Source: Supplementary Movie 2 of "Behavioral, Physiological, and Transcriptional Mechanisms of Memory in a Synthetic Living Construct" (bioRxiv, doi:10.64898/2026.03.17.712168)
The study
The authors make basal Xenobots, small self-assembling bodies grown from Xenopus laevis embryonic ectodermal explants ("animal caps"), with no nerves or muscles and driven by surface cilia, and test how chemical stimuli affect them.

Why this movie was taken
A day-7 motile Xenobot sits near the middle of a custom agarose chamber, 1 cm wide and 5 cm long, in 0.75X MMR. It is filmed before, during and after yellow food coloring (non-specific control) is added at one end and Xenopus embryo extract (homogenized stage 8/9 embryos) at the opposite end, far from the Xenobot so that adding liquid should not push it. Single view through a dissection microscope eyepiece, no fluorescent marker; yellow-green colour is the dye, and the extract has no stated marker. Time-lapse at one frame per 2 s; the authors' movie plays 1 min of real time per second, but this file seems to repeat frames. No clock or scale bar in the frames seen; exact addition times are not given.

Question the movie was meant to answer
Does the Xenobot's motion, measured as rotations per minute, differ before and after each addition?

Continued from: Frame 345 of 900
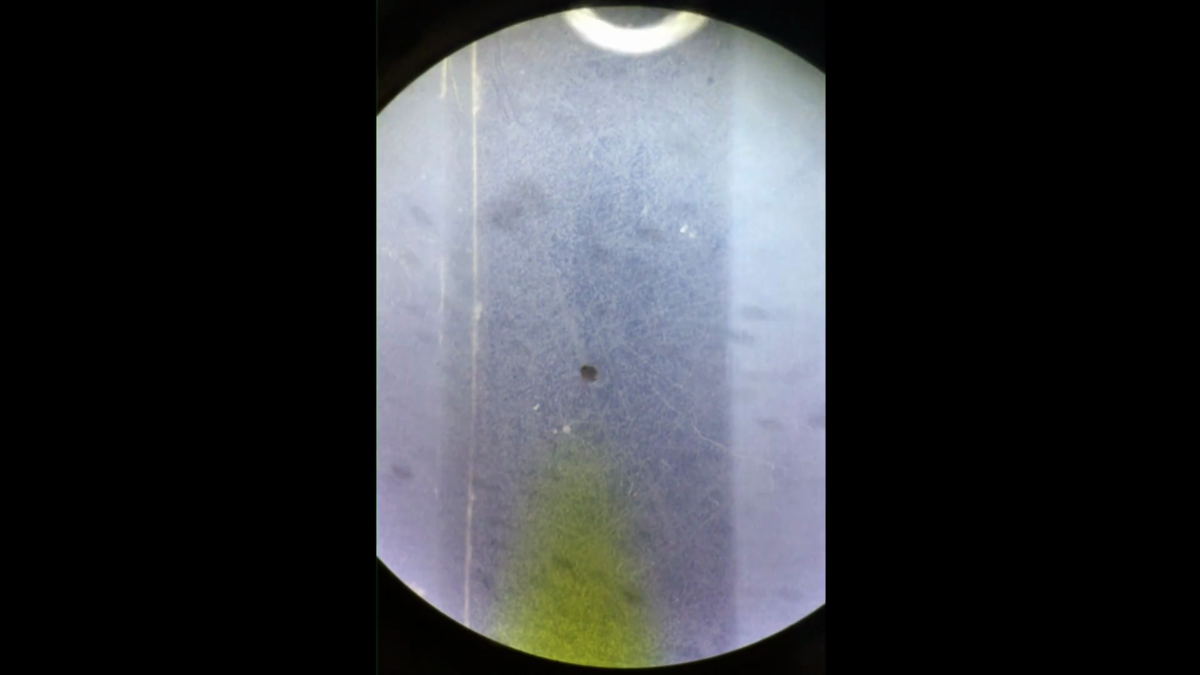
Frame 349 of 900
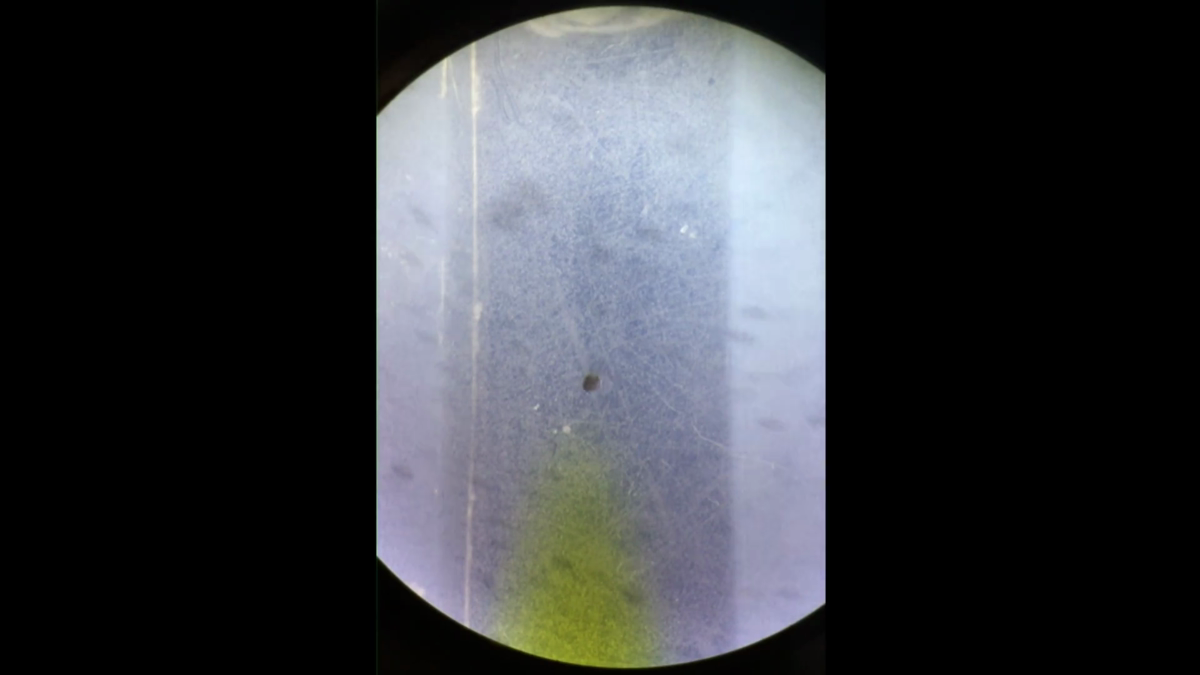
The Xenobot keeps circling on its cilia as embryo extract is added, now moving along the part of its loop that leads toward the dye. Its centre shifts about 0.4 mm that way, first nearly straight and then bending counterclockwise, while the body turns about 80-95° in the same direction. A quarter turn in four file frames fits the gently rising pace of the last loops. This paired turning and curving again suggests a thrust fixed to the body by how its multiciliated cells are placed.

Together with the previous step, the bot has moved about 0.5 mm away from the extract end, but that is the width of one loop and needs no push or avoidance. The dye front stays put, so the gap narrows to roughly 1.5 mm mainly because the bot swings toward it. Neither visible dye contact nor a chemical response to extract has occurred.

At the far end the bright arc has already gone, and a thin pale, streaky fringe enters in its place. This is probably the front of the extract itself, still more than 12 mm from the skin.

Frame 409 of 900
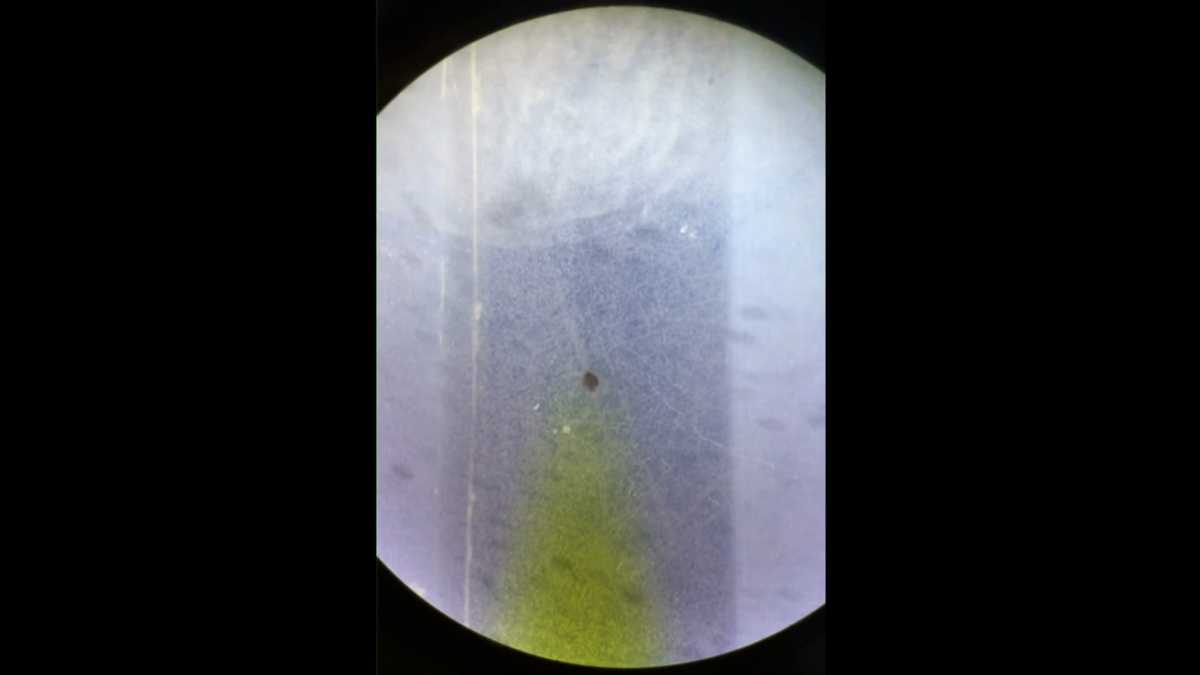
The Xenobot keeps circling faster while embryo extract spreads toward it from one side and dilute dye reaches it from the other. It makes about 3.7 counterclockwise turns at roughly 16.4 file frames each, about 1.8 rotations per minute if no frames repeat, against 1.45 before any addition. The rise is smooth, perhaps slightly steeper than before extract. It comes before the visible extract arrives, so contact with that cloud cannot have started it.

A pale, streaky cloud advances nearly 8 mm and slows along the way, its front still 5-6 mm short of the skin. Homogenized embryos are rich in yolk platelets and lipid, which probably scatter the light. The cloud grows from the pale fringe, not from the earlier bright arc. Its spread past the channel wall suggests a surface layer, so extract may reach the floor-level bot later than the cloud does.

The loop keeps its 0.5 mm width and slides about 0.4 mm toward the dye end, still about 0.1 mm per turn, so the spreading liquid has not visibly pushed the bot off course. Faint dye now borders its skin and probably touches it, with no sudden change in turning.

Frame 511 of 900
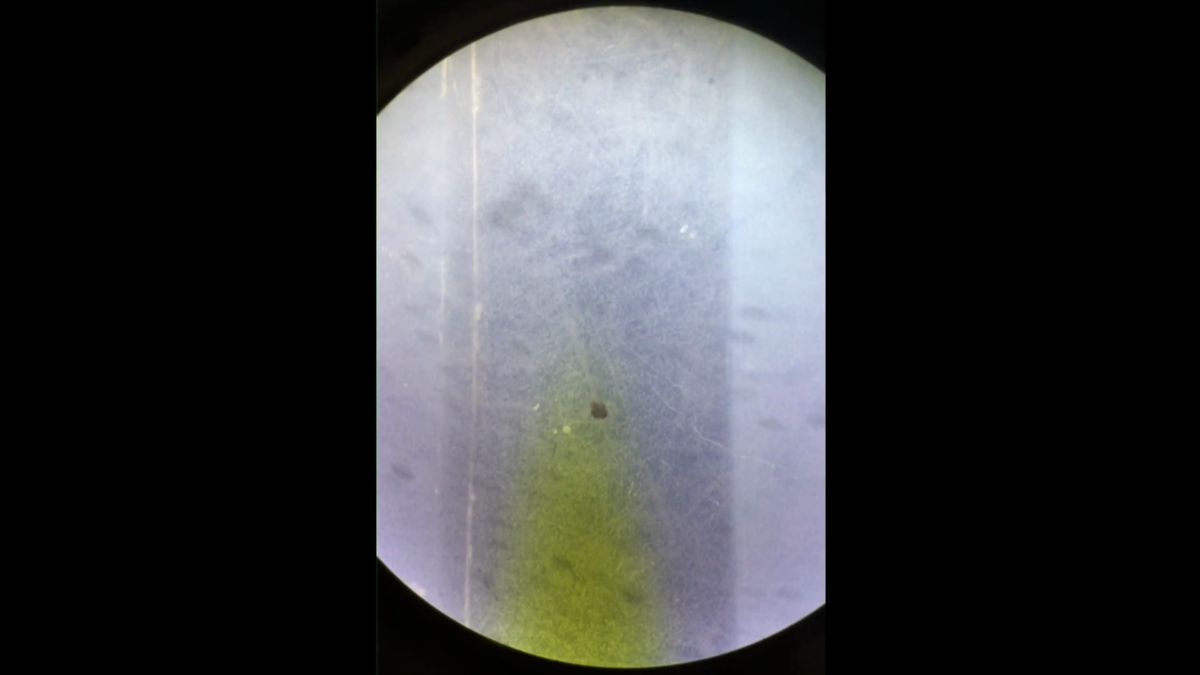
The Xenobot keeps circling, and faster, while dye surrounds its skin, so contact with the food coloring does not slow its motion. It makes about 6.6 counterclockwise turns at roughly 15.5 file frames each, near 1.95 rotations per minute if no frames repeat. The faint dye edge passes the bot by roughly 2 mm. The rate rises no more steeply than it did before contact, so the dye touching the skin is not marked by a jump.

The loop slides about 0.75 mm toward the dye end, close to its usual 0.1 mm per turn. The bot ends more than 1 mm along only because it is also at the near side of its loop. Drift that keeps step with turning is more likely tied to the bot's own spin, for example by how it touches the floor, than to a current or avoidance. The loop remains about 0.55 mm wide, so the thrust pattern over the body is little changed.

The extract cloud did not stop where I last left it: it advances several more millimetres, and its fading edge reaches the bot's level beside the channel wall late in the interval. Opposite spread of extract and dye suggests layered exchange flow. Extract contact is now plausible, but no distinct response marks it.

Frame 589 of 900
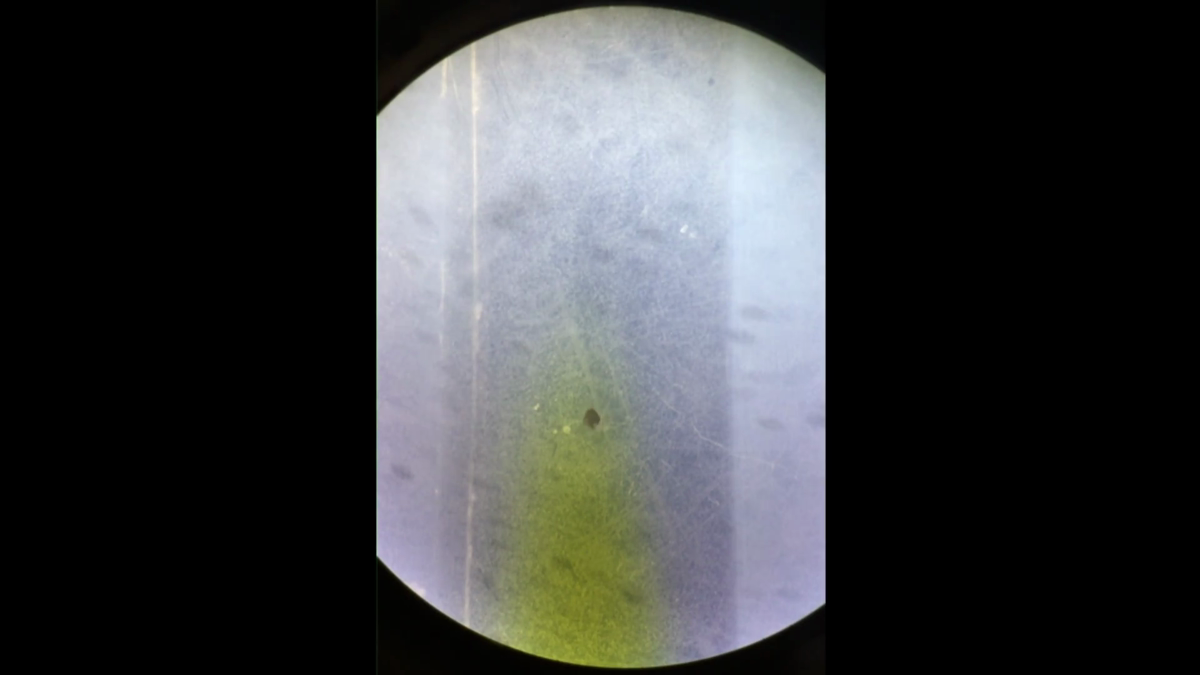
The Xenobot keeps circling ever faster as the dye thickens around its skin, so its cilia work well in more concentrated food coloring. It makes about 5.4 counterclockwise turns at roughly 14.4 file frames each, near 2.1 rotations per minute if no frames repeat. That is about 1.4 times the pace before any addition, and the rise is gradual, with no step as dye thickens or the extract edge passes. The angular body seems to change shape only because it is caught at different points of its spin.

Its travel toward the dye end has not stalled: the loop, still about 0.55 mm wide, slides about 0.7 mm that way, slightly more than 0.1 mm per turn. Loop width and drift per turn are close to baseline, so turning, thrust and drift have all sped up together. More vigorous beating everywhere would do that; a rearranged beat pattern would more likely widen or tighten the loop.

Faint pale streaks, probably extract, creep toward the dye end and fade while the dye's tip edges the other way, again fitting layered flow. A pale disc about the bot's own size lies beside it on the same side however the body is turned, and was there before any liquid was added. It is probably a reflected or refracted image of the bot, not mucus or extract.

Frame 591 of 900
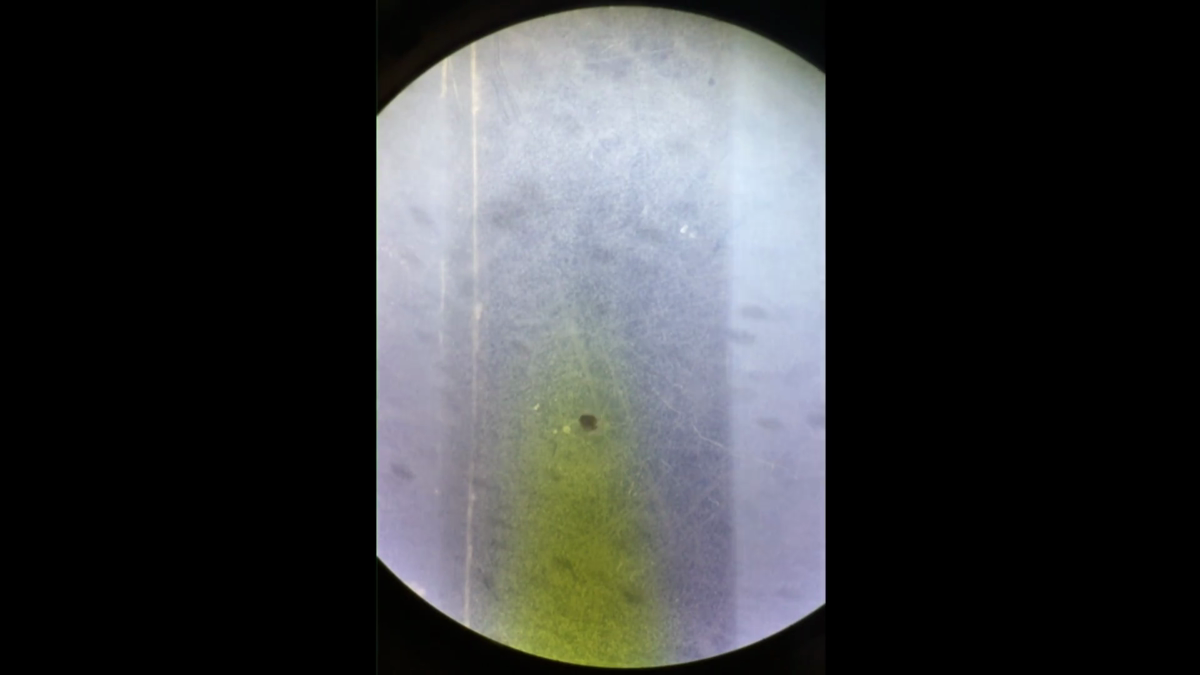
The Xenobot is still circling under its own ciliary drive within the dye, and this step fits its raised pace. Its body goes from lengthwise and pointed to compact and more crosswise. The tapered end swings from the extract side toward the side with pale floor debris, a counterclockwise turn of about 50-55°. At baseline the same two file frames held about 35°, so turning is now roughly one and a half times faster, in line with the loops just before. One step alone would not show this, but it continues a steady run of shortening loops.

Its centre moves only about 0.2 mm obliquely toward the dye end, a normal orbital step, while the debris and dye edge stay put. The pale disc beside the skin shifts along with the body but does not turn with it, which again favours an optical image over mucus or a floor mark. No separate response to extract is evident.

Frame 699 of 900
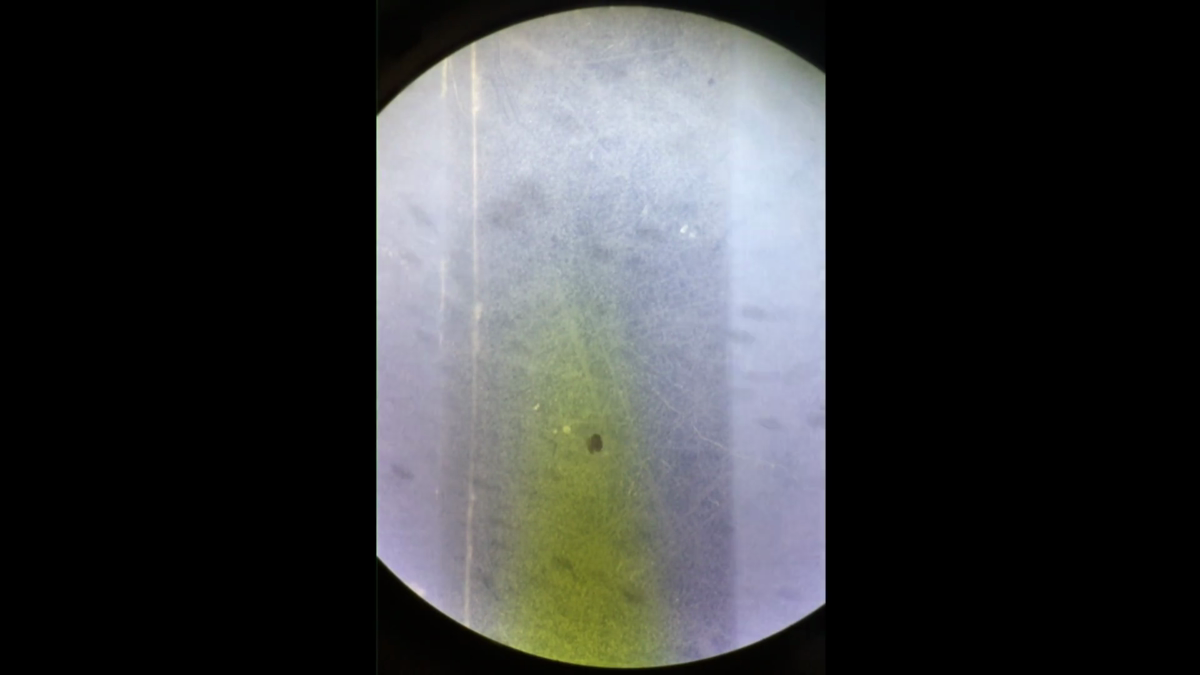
The Xenobot keeps circling on its cilia within thickening dye and is still slowly gaining speed. It makes nearly eight counterclockwise turns at about 13.9 file frames each, close to 2.2 rotations per minute if no frames repeat, so it now turns about one and a half times as fast as before any addition. The alternating lengthwise and crosswise outlines are different moments of this spin.

The loop, still about 0.55 mm wide, slides steadily toward the dye end by about 0.9 mm, without stops or spells. That is about 0.12 mm per turn, barely more than at baseline, so the faster drift mostly reflects the faster turning. This argues against a push from a return flow or a new avoidance of extract, either of which should have changed the drift independently of the spin.

The dye front creeps the opposite way, toward the extract, and broadens. Having moved into denser dye, the bot shows no avoidance of it. Extract may also bathe the skin by now, but the speed-up shows no break that would separate its effect from whatever began earlier.

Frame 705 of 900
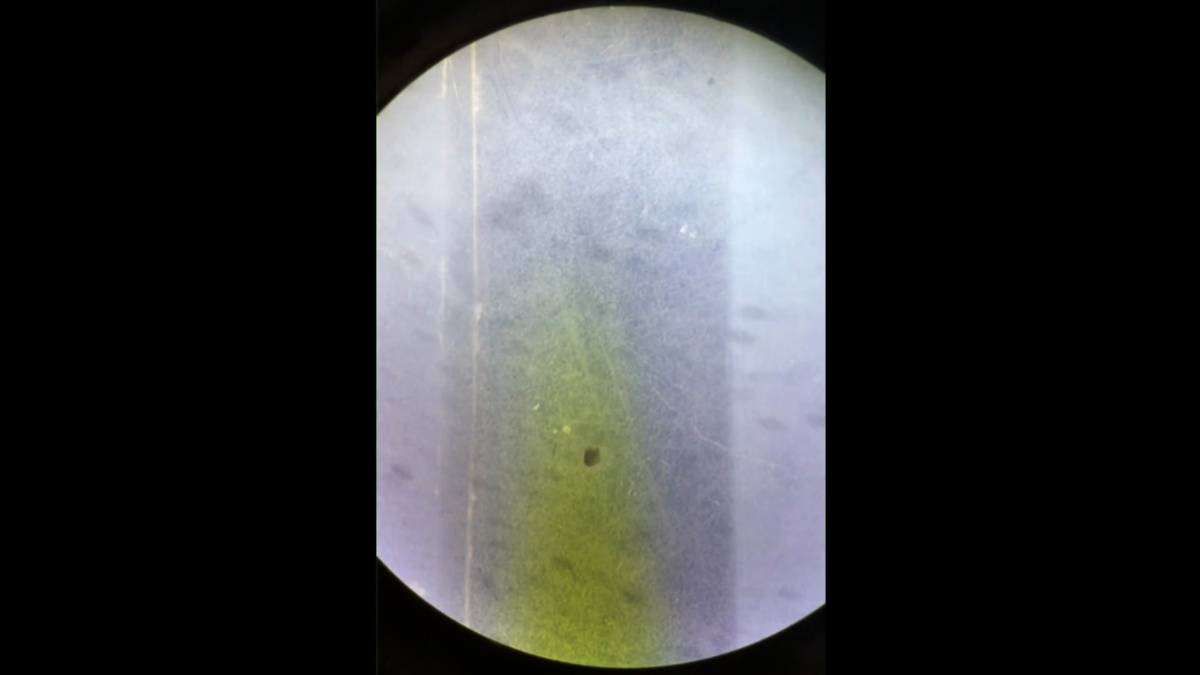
The Xenobot is turning clearly faster than in its early baseline, so its cilia drive it strongly in the dye and extract mixture. Its long axis passes from lengthwise through crosswise and back toward lengthwise, nearly half a counterclockwise revolution in six file frames, where half a turn took just over ten at baseline. Its centre follows an arc of about 0.5 mm, sideways and then toward the dye end, curving the same way while the floor debris and dye front stay put. Thrust therefore still seems fixed to the body.

This is not a burst: about 2.25 rotations per minute, if no frames repeat, is where the long, smooth rise of the preceding loops leads. A higher ciliary beat frequency could speed the turn, perhaps through calcium or serotonin, and in the embryo's skin serotonin from small secretory cells does regulate beating (PMC5483018). Slow warming or an effect of the dye mixture would fit as well. Because the rise began before extract was added, extract cannot be its only cause.

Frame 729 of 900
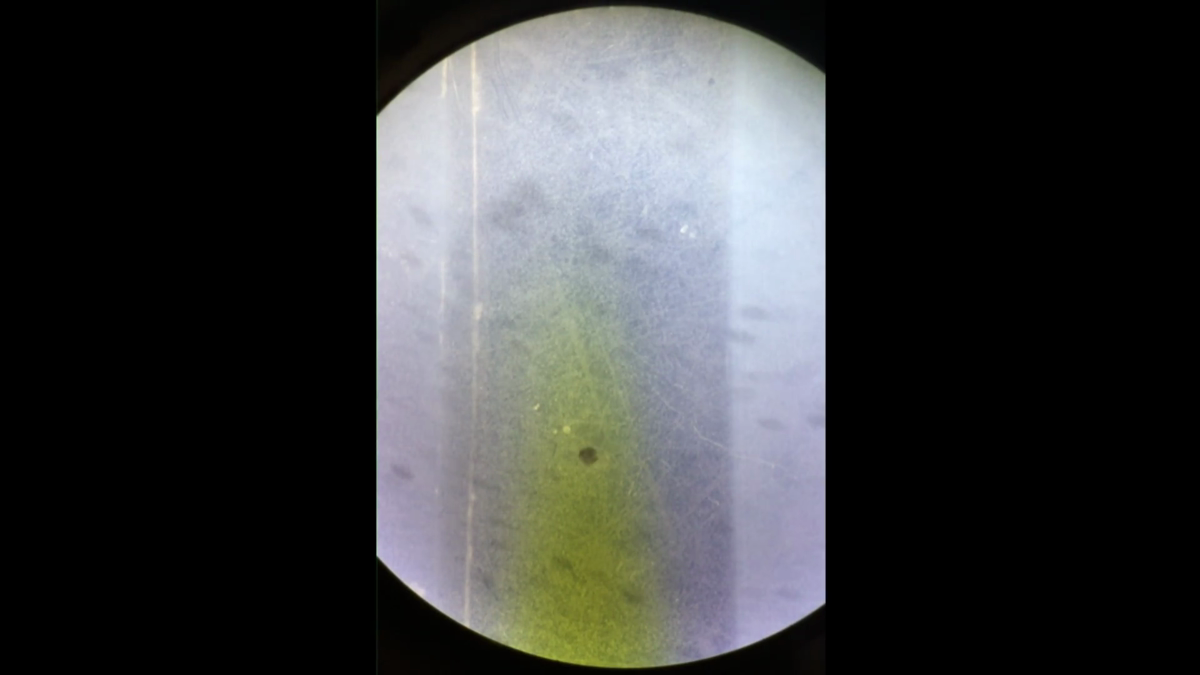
The Xenobot sustains its faster circling, so its multiciliated cells are probably delivering more torque than at baseline. Its centre traces nearly two counterclockwise loops roughly 0.5 mm across, each taking about 13.5 file frames, or about 2.25 rotations per minute if no frames repeat. Before any addition a loop took about 21, so the body now turns about one and a half times as fast on a loop of nearly the same size.

The body keeps one orientation relative to its direction of travel, so its alternation between lengthwise and crosswise is the spin itself, and no roll is needed. It ends close to its start only because of where it is in the loop; the loop as a whole still slides about 0.2 mm toward the dye end. Its path shows no straightening into arcs or runs, as might be expected if the coordination between ciliated cells had been rearranged.

An extract signal could raise beat frequency through calcium or local serotonin, but this is a guess. Extract contact remains unseen, dye also surrounds the skin, and the gain in pace is a continuation of one that began before extract was added.

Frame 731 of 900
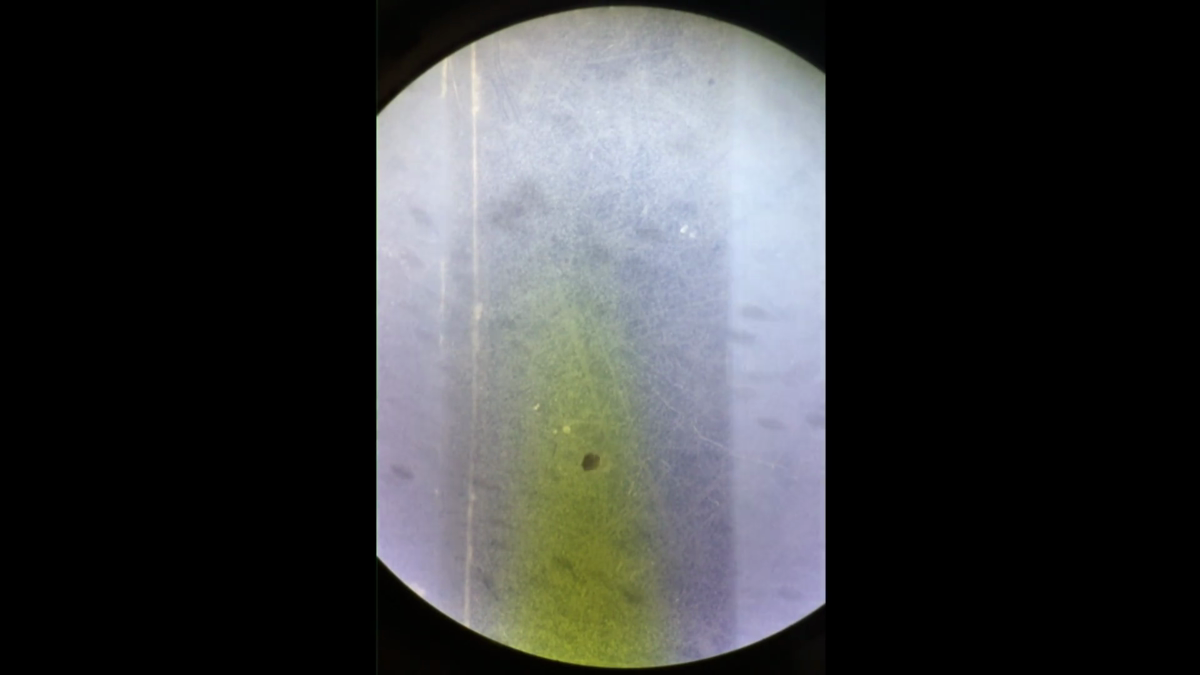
The Xenobot keeps circling under body-fixed ciliary thrust, and this step fits the faster pace of the last two loops. Its centre moves about 0.3 mm, mostly toward the dye end, while the floor debris and dye front stay put. At baseline two file frames carried it only about 0.16 mm, so both its speed along the loop and its spin have risen.

The body goes from slightly crosswise and notched to an angular, tilted outline, a counterclockwise turn of about 65-75°. The direction is the same as in every earlier loop.

The faint pale disc still lies beside the skin on the same side although the bot has travelled and turned many times. A structure attached to the skin would have gone round with it, so bent or reflected light remains the best explanation. No avoidance of dye is evident, and the extract's role remains unproven.

